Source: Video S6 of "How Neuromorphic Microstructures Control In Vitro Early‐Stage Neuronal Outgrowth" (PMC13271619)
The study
The authors print arrays of polymer micropillars by two-photon polymerization, shaped like dendritic spines (thin, stubby or mushroom) and set at high, medium or low density. They culture primary cortical neurons from 9-day chicken embryos on them and study adhesion, growth cones and neurite outgrowth.

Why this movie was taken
It is one of nine live recordings, one per pillar shape and density; this one is listed as mushroom-shaped pillars at medium density (0.11 pillars/µm²). The identification rests on the file caption; no label in the frames confirms it, and shape and density are hard to verify by eye. Imaging is transmitted light (brightfield in the text, phase contrast in one figure legend), with no fluorescent marker. The substrate is coated with poly-L-lysine. The regular grid of dark dots is the pillar array; the analysis treats the area outside pillars as control. Single panel, 73 frames, covering the first 24 h of culture at 37 °C. Frame interval and scale are not stated, and there is no clock or scale bar.

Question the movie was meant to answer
How do neurites and their growth cones behave over time on this pillar array?

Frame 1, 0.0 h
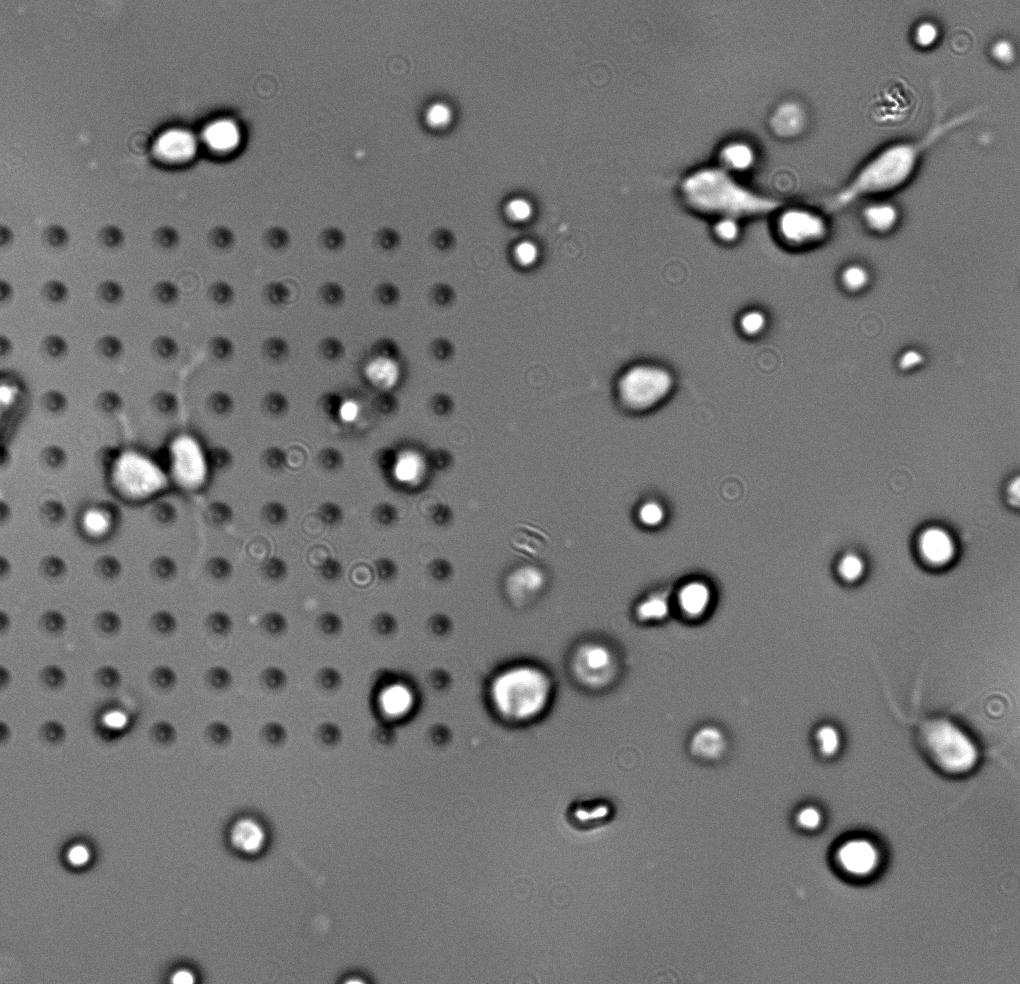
These are embryonic chick cortical neurons, freshly dissociated and now rebuilding their polarity on a polylysine-coated surface, part flat and part studded with pillars. Polylysine holds the negatively charged cell surface electrostatically. From other work, actin-driven filopodia and lamellipodia in the growth cone probe the substrate, adhesions couple retrograde actin flow to it, and microtubules advance behind to consolidate the neurite. The experiment asks whether spine-like pillars act as anchors that capture, steer or stall growth cones, with the flat area as control.

The culture is at an early stage, though some neurons have already started neurites, so attachment preceded this first frame. On the array, two neighbouring somata sit among the pillars; one extends thin processes from opposite poles, and its longer one bends close to a pillar. That could be contact guidance, but one still frame cannot separate it from chance. On flat substrate, one neuron is elongated with branching processes at its tip, and another sends several fine neurites from a rounded soma. Many other bodies are compact, bright and without processes: probably unspread cells, dying cells and debris.

A soma spans about one pillar spacing, which at the listed density would be only ~3 µm, so I treat that density cautiously.

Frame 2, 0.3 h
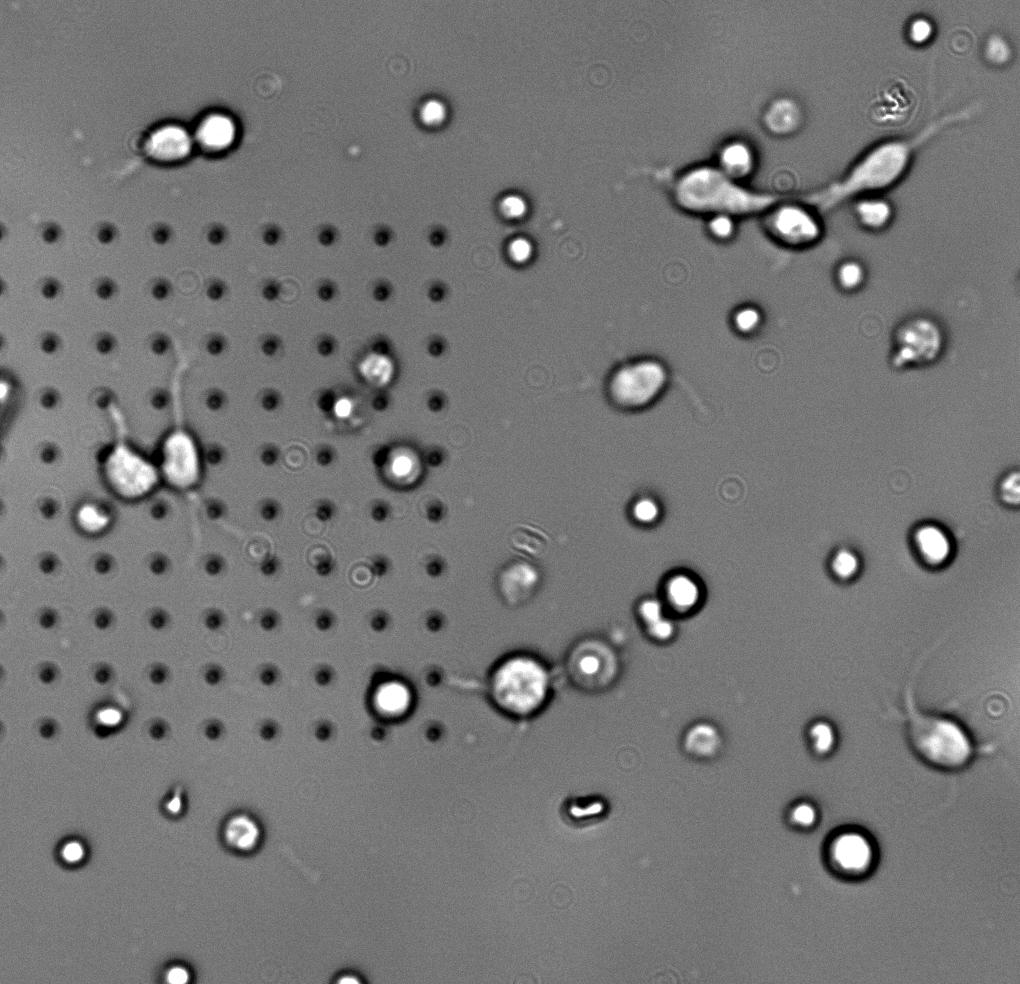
Several attached neurons are sprouting neurites within one frame interval, probably as local actin bursts push through the cortex and microtubules follow. The clearest case is the large soma beside the array. It was smooth and rounded, and now sends one process toward an edge pillar, another against its neighbour and a short stub from a third side. Several sites starting at once fits a neuron that has not yet chosen an axon. Other flat-area cells have also extended: the oval neuron's process is longer, one of the paired cells has a new neurite, and a splayed tip has formed on the clustered neurons.

On the array, one neuron's short process has lengthened and its tip now overlaps a pillar, so contact is plausible but not yet capture. Its neighbour's upper neurite has straightened and its tip lies between pillars, so the earlier bend toward a pillar was not fixed. That neighbour also shows a thin new branch leaving its lower pole along the lattice diagonal, passing close to a pillar. Sprouting on flat substrate shows that pillars are not required for initiation.

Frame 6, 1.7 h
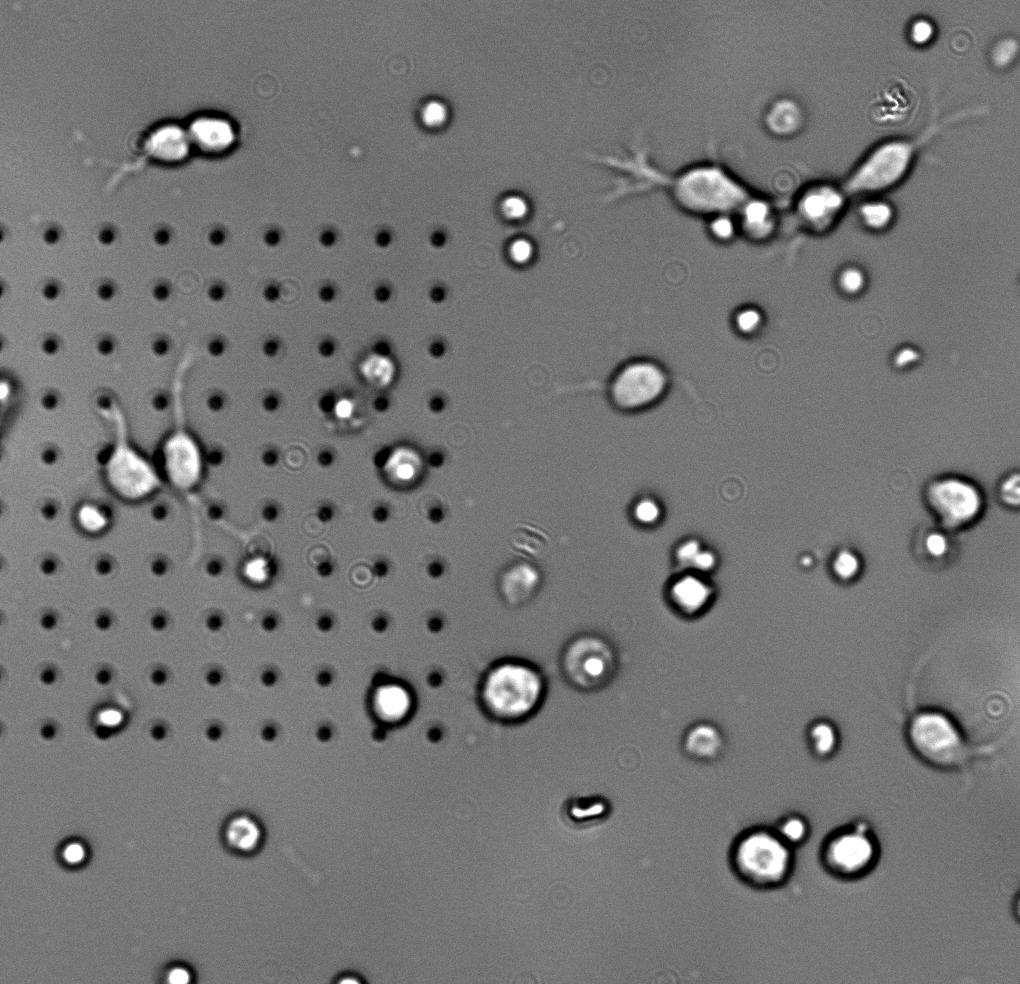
The neurons are testing processes and keeping only some, as expected when adhesion and microtubule support have not yet stabilised a neurite. The large soma beside the array shows this best: it kept a process at or near an edge pillar for about an hour, then rounded up and lost every clear process between 1.3 and 1.7 h. So proximity to a pillar did not hold it; probably weak adhesion gave way to actomyosin contraction. On flat substrate, the clustered neuron's splayed tip shortened by 1.3 h and then regrew into a broad, branched fan within one frame interval, while the oval neuron lengthened one process as the opposite one shortened.

On the array, the left neuron's process has grown modestly and now hooks beside a pillar, compatible with contact but not proof of capture; a faint second process on its far side appeared at 1.3 h and is nearly gone. Its neighbour's upper tip bent back toward the nearby pillar at 0.7 h and forked at 1.0 h with one prong toward it, which revives pillar sampling without showing a hold. A bright cell has settled on the neighbour's diagonal branch.

Elsewhere, one bright cell collapsed to a compact core in a pale envelope, probably dying, while newly arrived cells suggest continued settling.

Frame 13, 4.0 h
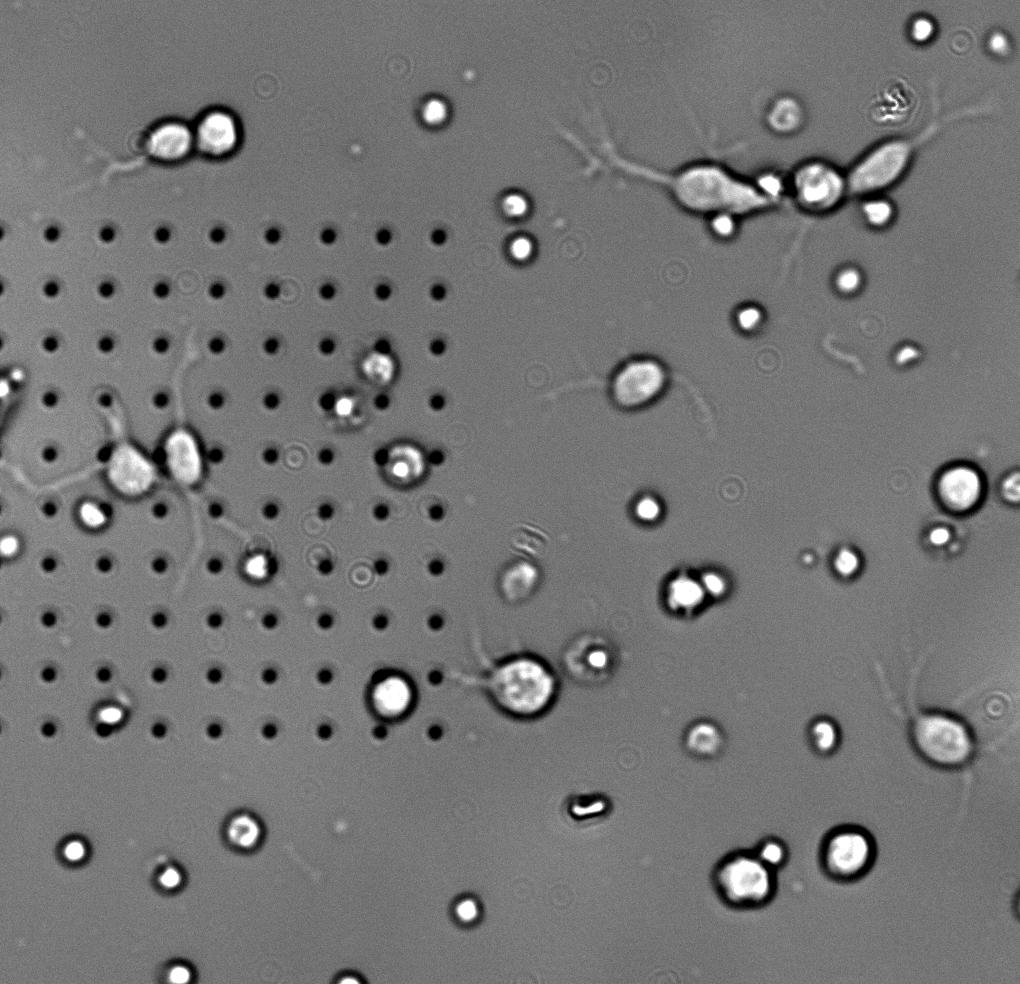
The neurons are shifting from brief probing toward fewer, longer neurites, though none is clearly committed to becoming an axon. On the array, the left neuron kept its hooked process beside a pillar with little advance. On its far side it made a thin process at 2.0 h that faded by 2.7 h, then tried two short ones at 3.0–3.3 h and extended one by 3.7 h. By 4.0 h this neurite spans at least two pillar spacings and reaches the edge of the field. It bends near a pillar but runs mostly between rows, so pillars neither block outgrowth nor clearly capture it. Its neighbour's neurites lengthened only modestly.

The large soma beside the array put out short-lived stubs, then by 4.0 h sent processes back toward the array, one to an edge pillar. Its earlier rounding was therefore reversible. On flat substrate, the clustered neuron's fan has become a shaft with distal branches, probably as microtubules filled the base while actin kept the tip exploratory.

Some bright, neurite-free cells repeatedly bulge and smooth over, which suggests active cortical contraction. They are not inert debris, though blebbing could precede either spreading or death.

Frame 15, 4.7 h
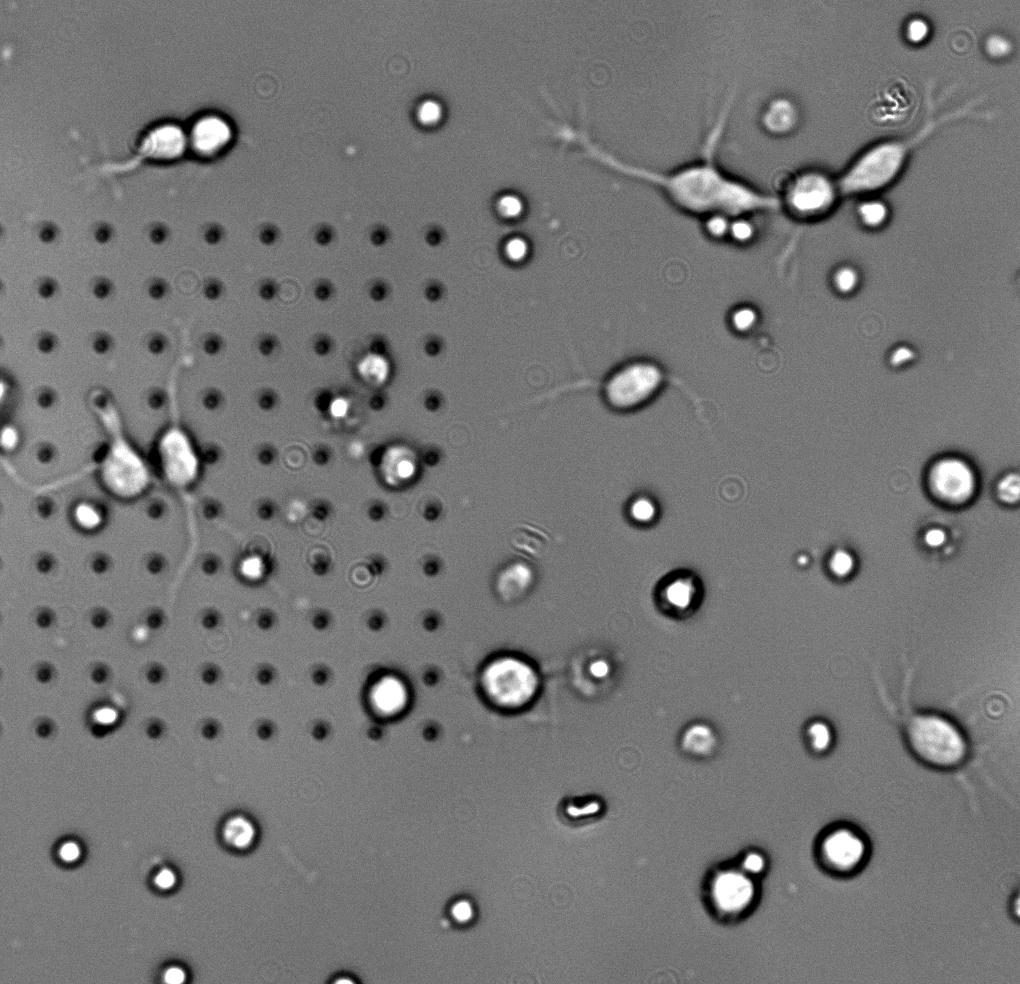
The neurons are still exploring reversibly, and the large soma beside the array gives the clearest case. By 4.3 h it had withdrawn both array-facing processes, including the one at the edge pillar, and rounded up. By 4.7 h its most visible thin processes were on the opposite side. This second loss shows again that reaching a pillar does not by itself anchor a process; contractility probably still outweighs adhesion, and the sprouting site can be reset.

The left array neuron's hooked process behaves differently: it has thickened and its tip now overlaps a pillar. That strengthens the case for persistent contact, although a slight focus change limits the reading and adhesion itself is not visible.

On flat substrate, the clustered neuron turned a faint side fan into a discrete process by 4.3 h, which was thicker and forked by 4.7 h. Its main neurite keeps a filopodia-rich growth cone, so consolidation does not require pillars. A bright, neurite-free cell drew in its side bulge, consistent with continuing cortical contraction.

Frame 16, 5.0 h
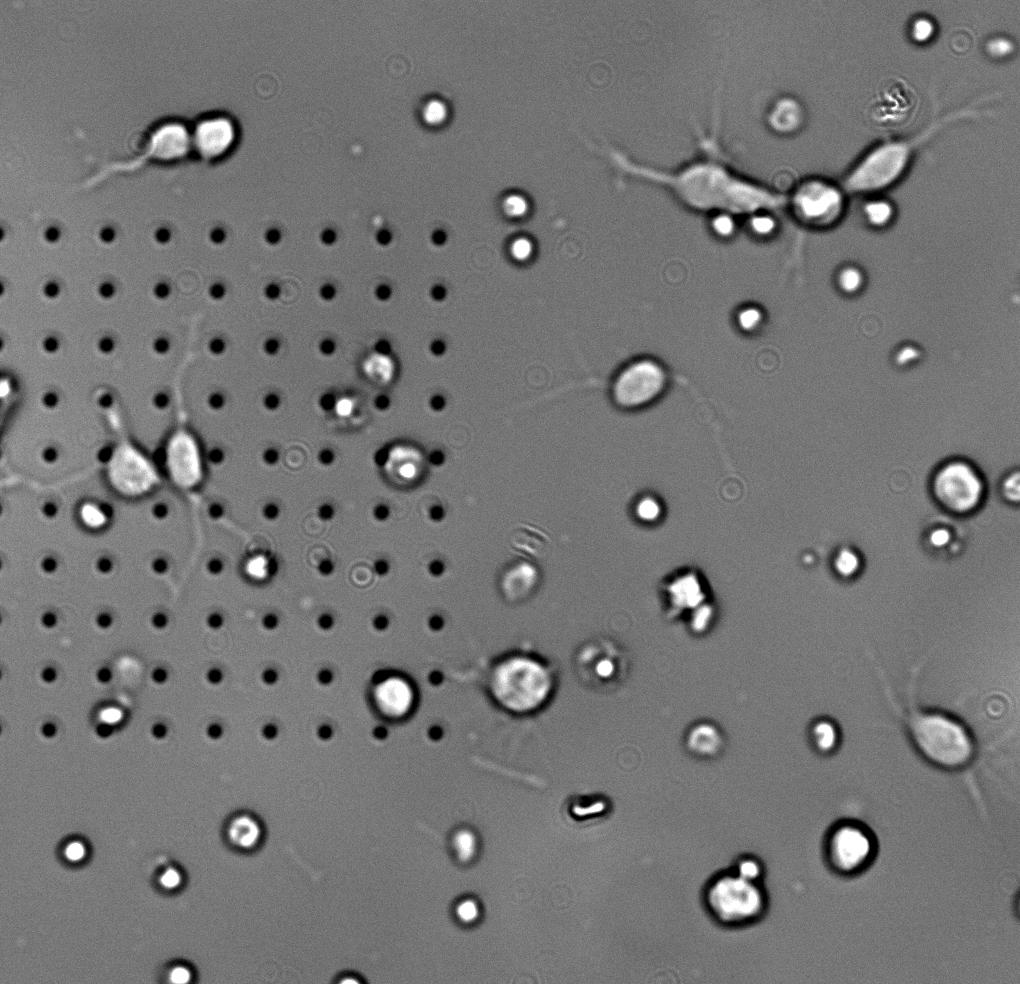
Neurite growth remains a local, reversible contest between extension and withdrawal. On flat substrate, the clustered neuron's main neurite has shortened by about half and its growth cone has pulled back toward the soma. Its forked side process is now a short splayed base with thin filaments, so I called these processes consolidated too early. Retrograde actin flow and myosin pulling probably outran adhesion there. Meanwhile the oval neuron lengthened one process while the opposite one barely changed.

The large soma beside the array again reversed polarity: its process on the far side is gone and a short one now points at an edge pillar. Its body looks broader and less refractile, suggesting spreading. On the array, the hooked process still overlaps its pillar, while the left neuron's long neurite has straightened, perhaps under tension. The neighbour's side branch is clearer, but sharper focus may explain that.

One bright, neurite-free cell has become angular with a large side lobe, consistent with blebbing or fragmentation and possibly death.

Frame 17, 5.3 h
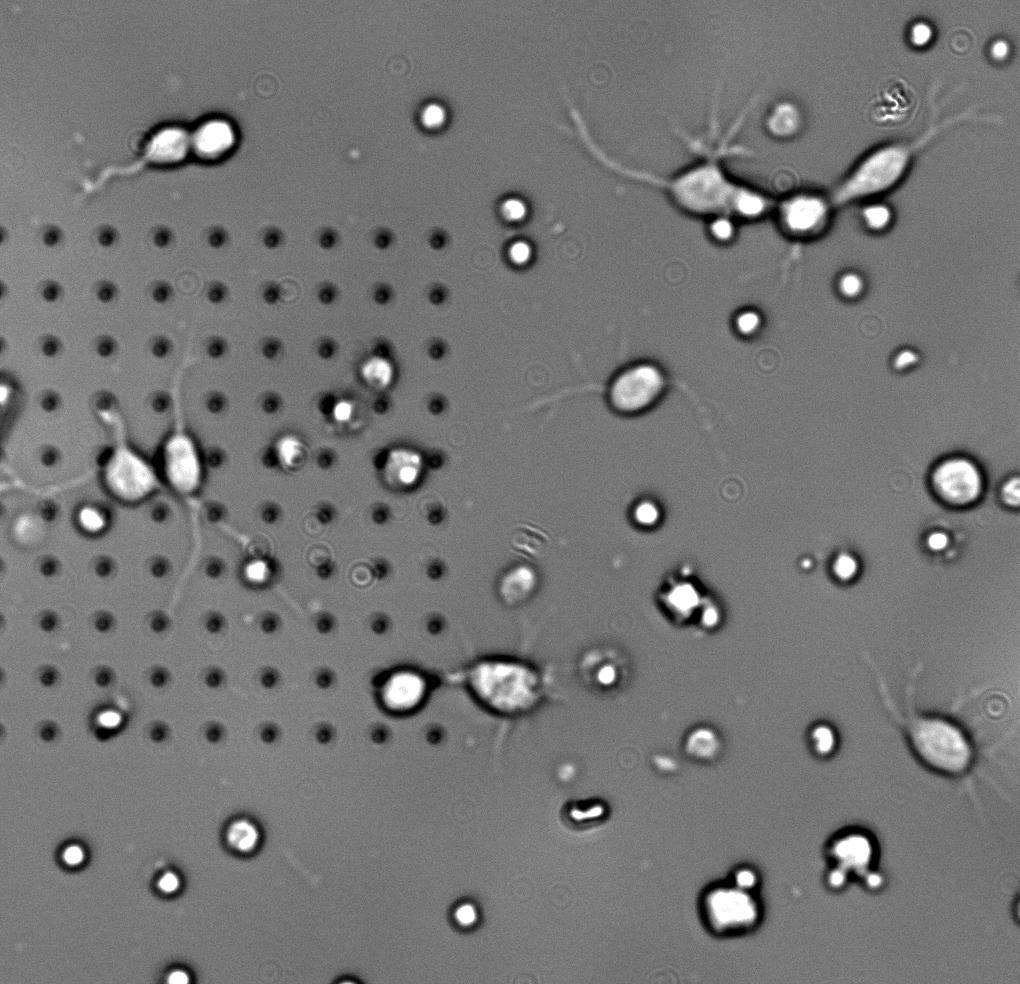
The large soma beside the array now appears to pull on its attachments rather than only probe. Its process meets a bright, rounded cell at the edge pillar, and the soma has lost its round outline and put out fine processes on other sides. Within one interval the soma shifted toward the contact by about 0.3 of a pillar spacing, and the edge cell, which had barely moved for over two hours, shifted toward the soma by about 0.2. Mutual approach is what tension across a cell-cell contact would produce, so the process is at least partly attached to that cell; the edge pillar did not hold the cell in place. Which cell generates the force is not reported.

On flat substrate, the clustered neuron reversed its withdrawal: its main neurite regrew past its former reach and curved, while the splayed base became several fine, separate processes. Its earlier shortening was therefore a pause, probably with the shaft's microtubules retained.

On the array, the hooked process stays at its pillar. The neighbour's lower neurite lengthened modestly, and its diagonal branch can be followed past the bright cell lying on it, though a focus shift may have revealed part of this.

One smooth, neurite-free cell formed two buds, consistent with blebbing and possibly early death.

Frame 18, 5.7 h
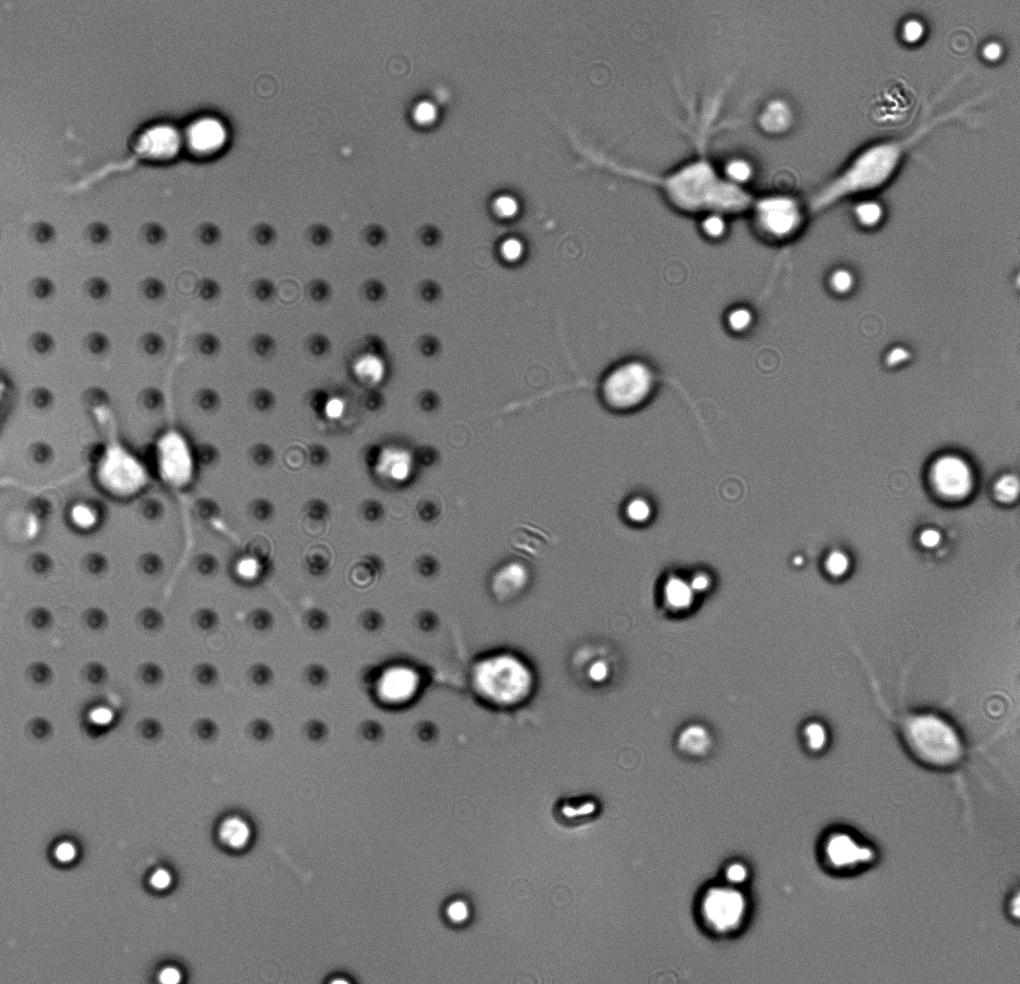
The clustered flat-substrate neurons appear to be pulling on one another as well as extending neurites. The central rounded cell has moved toward the left neuron, while the right neuron's trailing process has stretched into a longer taper between them. Contractile tension across cell-cell contacts probably explains this, although active soma migration could contribute. The left neuron's separate fine processes now rise from one short shaft with a branching tip, suggesting microtubules are entering a formerly actin-dominated base; its main neurite ends in a splayed growth cone. A forked process beneath the central cell persists, its owner hidden by that cell, and the oval neuron's left process has lengthened.

Beside the array, the large soma has rounded up again, drawn slightly back and lost its lower process, yet keeps a thin link to the bright edge cell. That cell has not sprung back from its displaced position, so the pull was brief but left the cell held nearer the soma. On the array, the hooked process remains at its pillar with little advance.

The two-budded cell now has a single side lobe, favouring dynamic blebbing over completed fragmentation; its fate remains uncertain.

